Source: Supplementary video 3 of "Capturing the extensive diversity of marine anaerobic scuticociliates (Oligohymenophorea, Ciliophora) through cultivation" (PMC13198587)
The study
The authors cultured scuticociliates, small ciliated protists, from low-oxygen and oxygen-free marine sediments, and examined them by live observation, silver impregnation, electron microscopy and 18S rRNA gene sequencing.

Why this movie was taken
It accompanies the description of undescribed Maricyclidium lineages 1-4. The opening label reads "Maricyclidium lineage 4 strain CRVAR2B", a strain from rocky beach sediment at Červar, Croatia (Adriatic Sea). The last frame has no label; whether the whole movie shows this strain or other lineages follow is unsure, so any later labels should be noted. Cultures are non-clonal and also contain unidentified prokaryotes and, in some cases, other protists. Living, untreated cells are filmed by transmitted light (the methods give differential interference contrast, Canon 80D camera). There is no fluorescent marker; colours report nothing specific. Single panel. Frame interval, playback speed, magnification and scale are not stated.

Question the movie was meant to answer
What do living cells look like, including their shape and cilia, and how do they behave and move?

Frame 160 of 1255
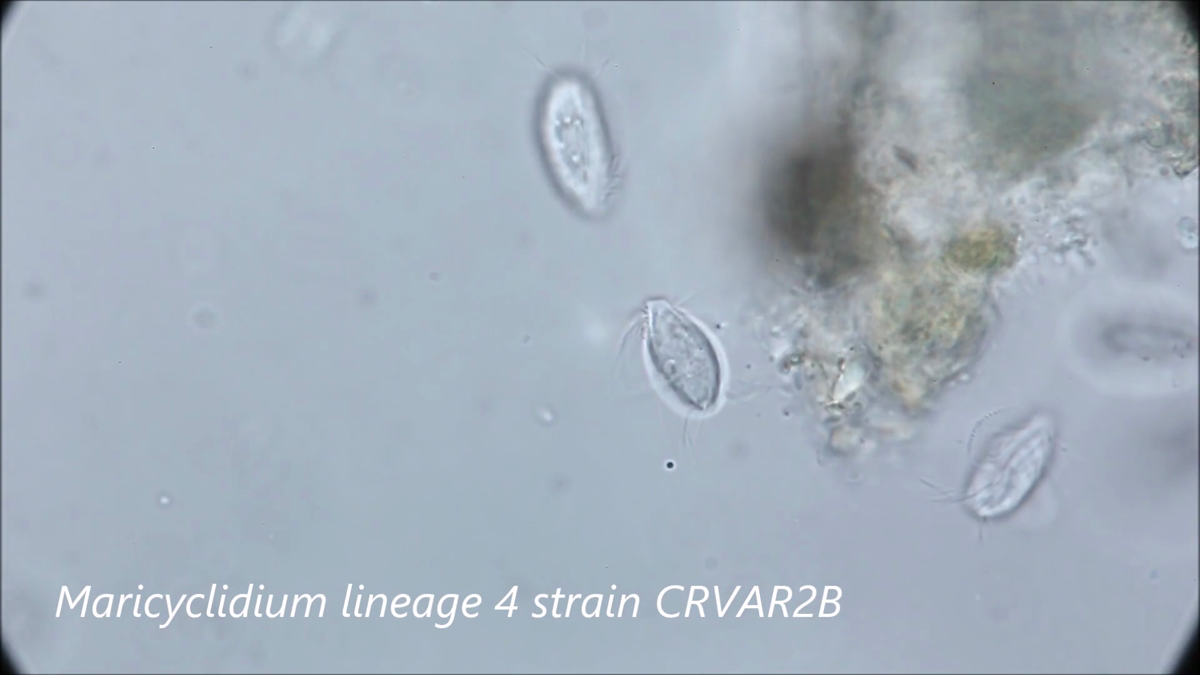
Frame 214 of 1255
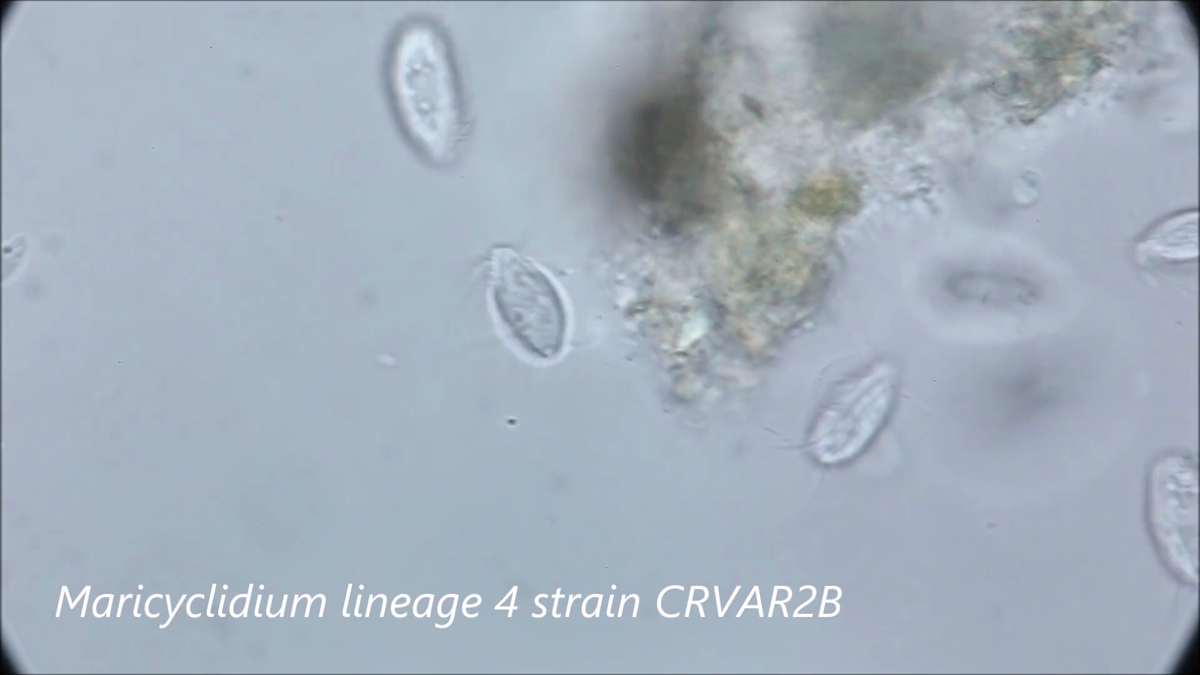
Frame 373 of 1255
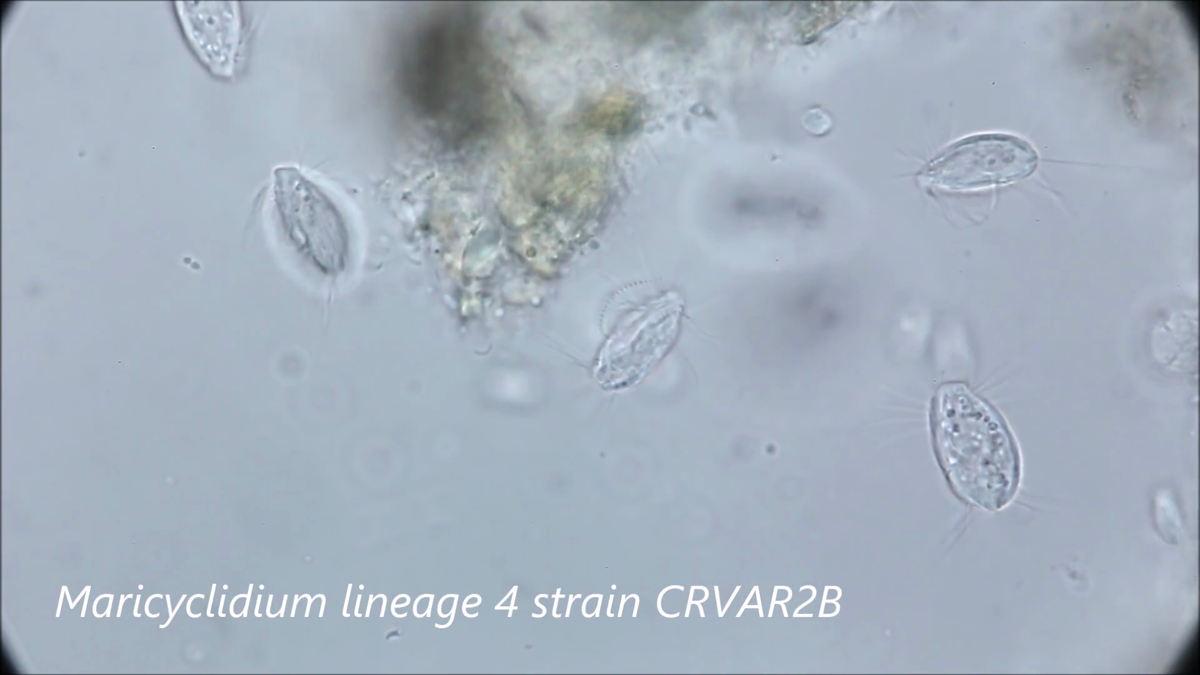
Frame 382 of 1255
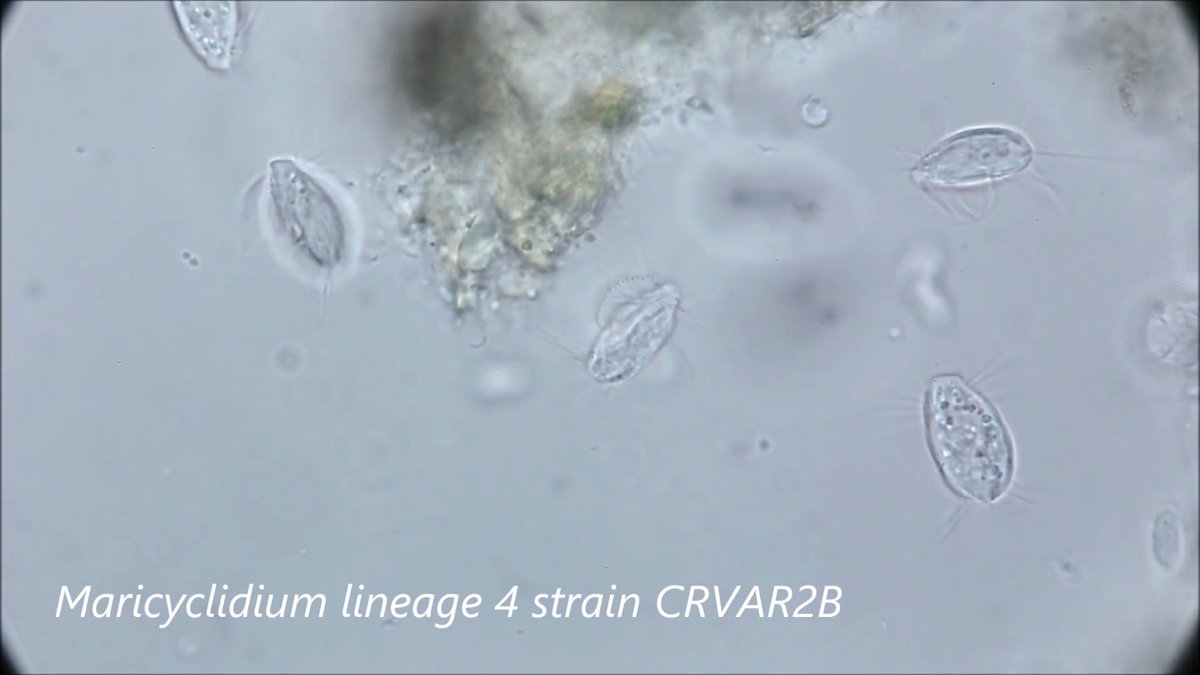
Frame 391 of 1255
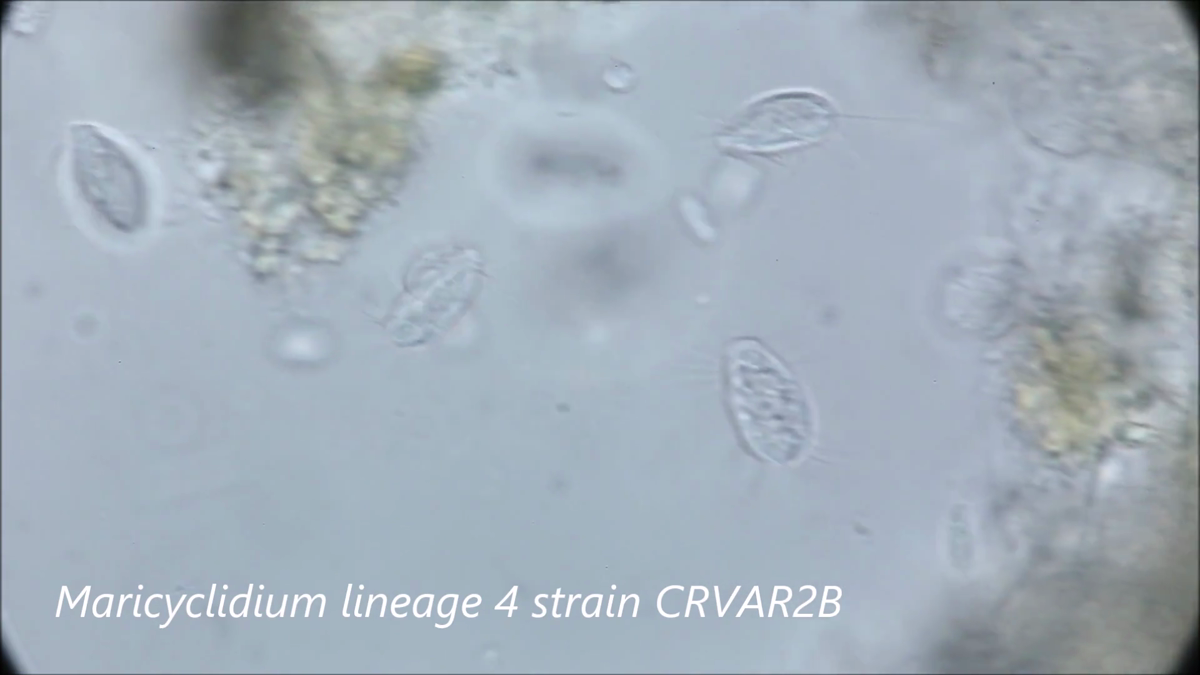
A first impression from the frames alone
The paroral membrane repeatedly folds and re-spreads in a body that otherwise holds still. Seen: a dotted ciliary arc shrinks to a short dark line near the rear of the mouth and reopens within a few frames, many times, while the body outline, detritus and stiff somatic cilia stay sharp. Established: in related cyclidiids the paroral membrane is usually described as a sail held out as a sieve while the membranelles pump. Inference: whole-membrane folding may be a gulping or sieve-emptying stroke, or part of the pump. Tilt out of the focal plane could exaggerate the collapse.

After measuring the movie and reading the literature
A ciliate's mouth sail flaps while body rests
In one resting oxygen-shunning ciliate, and by eye in a second, the row of long cilia beside the mouth swings in and out over and over while the body stays put, whereas another cell holds the same row nearly still.

What could not be tested comes first: no particle was followed into a mouth, and the decisive test, full-rate imaging in two focal planes, cannot be run on a file sampled every third frame. Function is therefore inference.

Scuticociliates carry beside the mouth a row of long cilia, the paroral membrane, usually pictured (from memory) as a sail spread while smaller membranelles draw water. Of 4 cells in this movie whose sail could be judged, 1 measurably flaps, 1 alternates by eye, 1 is nearly still and 1 is intermediate.

In the focal cell beneath the detritus, with the body aligned, the dotted arc formed by the sail swings between about 30 and 42 pixels from the mouth in frames 502-586, and about 31-44 in 82-127, roughly a tenth of the body length. Intermediate positions show a graded swing. Frame-to-frame change is 4.7-5.5 grey levels in the sail and 0.5-0.7 in the same cell's stiff cilia. The oval cell switches between a dotted fringe and a single line at 916-931, but fringes then follow one another and focus was drifting, so it is weaker evidence.

Comparisons are mixed. A cell in the second field keeps its sail spread at 640-700 with a change of 1.2, still twice that of its stiff cilia. The neighbour filmed in the same frames as the flapping cell is intermediate at 2.5, so it is not a clean focus control. The later windows drifted by several pixels before alignment; 82-127 did not.

The first reader's observation stands for the focal cell, with one correction. The 'short dark line' is the rear of an arc swung inward while the front blurs or leaves focus, leaving a ghost. Tilt exaggerates the collapse but does not explain the sideways displacement.

The interpretation is only partly supported. Active oral beating in a resting cell is the simplest reading; gulping or sieve-emptying is untested. The two windows share no stable period, so no rhythm is claimed.

The other two movies could not test it in the frames sampled. The source passages read describe paroral anatomy and swimming, not its motion; Figures 4 and 5 show static cells. Fig. 7Q and supplementary Fig. S4 G, H show this strain as fixed material and were not opened. The nearest other paper opened, on Pleuronema (PMC10077198), gave no beating in the passages returned. Seven searches found no direct report, weak evidence because the classical feeding studies are mostly outside this library. I treat it as a probable new instance of a familiar behaviour, seen in two cells of one strain.

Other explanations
1. Static membrane that only tilts or leaves focus. For: ghost arc in inward frames, hand refocusing (e.g. 124-148, 418-442), focus drift in the oval cell. Against: in the focal cell the arc moves sideways about 12 px between sharp positions while body and stiff cilia hold. As whole cause 3% in the focal cell, 15% in the oval cell; as a contributor, likely. The neighbour in the same frames is intermediate, so it does not settle this.

2. Whole-cell rocking. Against: shift 0.4 px SD or less in frames 82-127, steady stiff cilia. 2%.

3. Passive flutter in membranelle currents. Currents not measured. Large repeated excursions with sharp poses speak against it. 15%.

4. Stress or confinement in the preparation. Untested; compatible with real beating. 15%.

5. Gulping or sieve-emptying stroke. Untested. 12%.

These overlap and need not sum to 100%.

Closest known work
PMC13198587 (source, opened in passages): same strain and membrane; static anatomy and swimming only, as far as read.

PMC10077198 (four new Pleuronema species, opened, keyword passages): nearest other paper opened. Same: scuticociliates described alive, somatic cilia held out at rest. Differs: other genus, fast rotating swimming described, and no paroral beating in the passages returned.

PMC11871206 (Scuticociliatia phylogeny and morphology) and PMC7017328 (Stentor ciliary flows): not opened, search listing only.

From memory, not checked: Fenchel and others describe the Cyclidium/Pleuronema paroral as a spread sail used as a sieve, and motile undulating membranes occur in other oligohymenophorans. No paper I opened confirms this.

Left as new: the in-and-out swing seen in 2 of 4 cells of this strain.

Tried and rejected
First kymograph minimum caught the body edge and gave false radii near 18-20 px; repeated with a restricted range. Anterior sector unusable automatically. Beat frequency rejected: coarse sampling, no frame rate, no stable period. Neighbour as a still control rejected: 0.44 and a kinked distal edge. Difference/contrast ratio not used for empty background. No raw video on disk to recover missing frames. Two cells without a clear spread membrane set aside. Oval cell at 802-820 not settled. Particle tracking not attempted. Seven literature searches listed no paper on paroral beating. Dropped from the first version of this report: that camera shake or focus cannot produce the beat, which was too strong for the oval cell, and the simple 6-9 frame rhythm.

